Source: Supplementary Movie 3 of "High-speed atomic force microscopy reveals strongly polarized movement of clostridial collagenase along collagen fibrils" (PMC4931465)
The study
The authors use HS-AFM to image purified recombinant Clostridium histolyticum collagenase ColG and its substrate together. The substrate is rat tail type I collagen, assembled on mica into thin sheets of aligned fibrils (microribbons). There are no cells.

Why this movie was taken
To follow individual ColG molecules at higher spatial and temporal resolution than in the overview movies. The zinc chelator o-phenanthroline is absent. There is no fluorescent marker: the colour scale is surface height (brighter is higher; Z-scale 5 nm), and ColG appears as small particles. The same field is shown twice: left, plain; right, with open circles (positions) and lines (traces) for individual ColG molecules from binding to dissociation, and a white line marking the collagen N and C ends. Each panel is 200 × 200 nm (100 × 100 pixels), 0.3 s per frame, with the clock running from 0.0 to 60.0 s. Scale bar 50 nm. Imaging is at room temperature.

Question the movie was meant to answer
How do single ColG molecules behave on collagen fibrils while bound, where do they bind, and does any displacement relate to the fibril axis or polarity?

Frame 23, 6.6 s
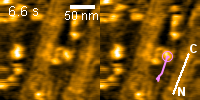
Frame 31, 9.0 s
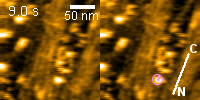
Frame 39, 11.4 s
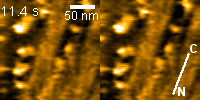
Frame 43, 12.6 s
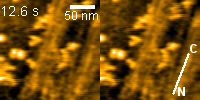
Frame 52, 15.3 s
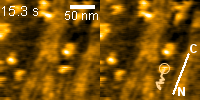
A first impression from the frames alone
All the long N-ward runs share one lane, so lane geometry rather than collagen polarity could set direction. Seen: the first, second, fourth and sixth travellers move N-ward in the same roughly 20-25 nm wide gap, starting near the same frayed material. Enzymes marked on the left margin and on the ribbon surface hold, jitter or shift only slightly. Inference: these runs are not independent tests of polarity. A loose end or opening on the C-ward side of intact material could by itself make N-ward the only direction with fresh substrate. The summary's polarity bias needs this alternative.

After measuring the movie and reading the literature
Long enzyme runs share one collagen groove
In this movie all four long runs of a collagen-cutting enzyme toward one end of collagen happen in a single narrow groove, so they are not four independent tests of direction, and whether the groove or the collagen itself sets that direction cannot be settled from the movies available.

The test that would decide between collagen polarity and groove geometry cannot be run: no movie offers several long runs from a gap facing the other way, and the paper's 69 scored molecules are not broken down by lane. What follows is what one field shows.

ColG's long N-ward travel in this field is confined to one groove. All 4 of 4 runs of 43-64 nm lie in it; 0 of 8 tracked molecules outside it made such a run, against 4 of 7 inside (post hoc p = 0.026). Drift is too small to matter. The runs therefore sample one site, and the first reader's warning about independence is fair.

The groove is partly made by the enzyme. As beige moves gradually N-ward, collagen disappears behind it. Beige and cyan have clearly more material N-ward than C-ward in all nine measurement settings, but green during its run does not, and pink gives no consistent answer. So the geometric prediction fits 2 of 4 N-ward runs. The fifth long displacement, navy, had the same C-ward gap yet left C-ward. That exit is two large steps over an empty floor, compatible with diffusion on mica, so it is weak evidence either way. Pink too consists largely of two jumps.

Other movies help little. Movie 6 is a crop of this one. With chelator, 0 of 18 tracked molecules moved 40 nm or more (also Supplementary Fig. 4). This fits a need for cutting, but both polarity and geometry need cutting. Against my reading, the small chelator moves matched the side with more material in 12 of 18 tracks, which is not significant. Movie 5 gave one weak case in the other direction and was not fully tracked.

The paper already boxes this groove in Fig. 4a and says several molecules used the same fibril, reading it as one engagement easing the next. Figs 4b and 5d show runs from it, and at least four of about eight or nine curves in Fig. 4d match it. Fig. 2 shows edge digestion without run direction, and polarity was assigned from D-bands. The closest independent work, on ColH, supports C-to-N progression on peptides while calling for direct tests; burnt-bridge motion of MMPs is the nearest precedent for substrate loss rectifying movement.

I favour intrinsic polarity at about 60%, with geometry about 20%. Seen: shared groove and a trench behind one enzyme. Untested: what sets direction. What is left as new is a statistical caution, not a new behaviour.

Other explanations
1. Lane geometry sets or strongly sharpens direction, about 20%. For: gap C-ward and material N-ward in 2 of 4 N-ward runs (beige, cyan), robust to 9 settings; Movie 4 12 of 18 lean. Against: no such contrast in the other 2 (green, pink; pink is contaminated by the clump), navy opposite, Movie 5 one enzyme with slightly more material C-ward (204 vs 161) and a drawn path about 20 nm N-ward (weak). The association is circular: N-ward digestion makes a C-ward gap.
2. Diffusion, detachment or linking of different particles accounts for some displacements, about 20% as a main account of the pattern. For: navy is two steps of -30 and -38 nm over empty floor; pink's run is mostly two steps of +33 and +15 nm; the paper's D on mica, about 1200 nm2/s, is about 27 nm rms per frame. Against: beige has no step over 10 nm and green's final climb is gradual. If pink is discarded, 3 runs remain.
3. Drift: too small.

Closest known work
PMC4931465 (source, opened): same lane sharing, stated and drawn; left over is only the non-independence point and the gap-orientation question. PMC3164694 (opened, passages): MT1-MMP and MMP-1 move by burnt-bridge biased diffusion, cut substrate behind blocking return; same rectifying idea, different enzymes, optical readout. PMC13284217 (opened, passages): ColH one-way recognition and proposed C-to-N progression; supports polarity, but on peptides, with the authors cautioning that direct kinetic evidence is lacking and citing the source paper for the fibril level. PMC6145945 (not opened, search abstract only): one-way chitinase on crystalline chitin. Four searches showed no gap-orientation test for ColG.

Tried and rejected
Movie 6 as a repeat: exact crop. Drift as cause: too small. 'Only N-ward in this lane': navy goes C-ward. 'Fresh substrate always ahead': false for green, undetermined for pink. Pink and blue matched to Fig. 4d curves: not convincing, not counted. Movie 5 tracking: circle detection failed, green mask weak. Earlier confidence of 75% in polarity lowered to 60% because no test separates it from geometry.

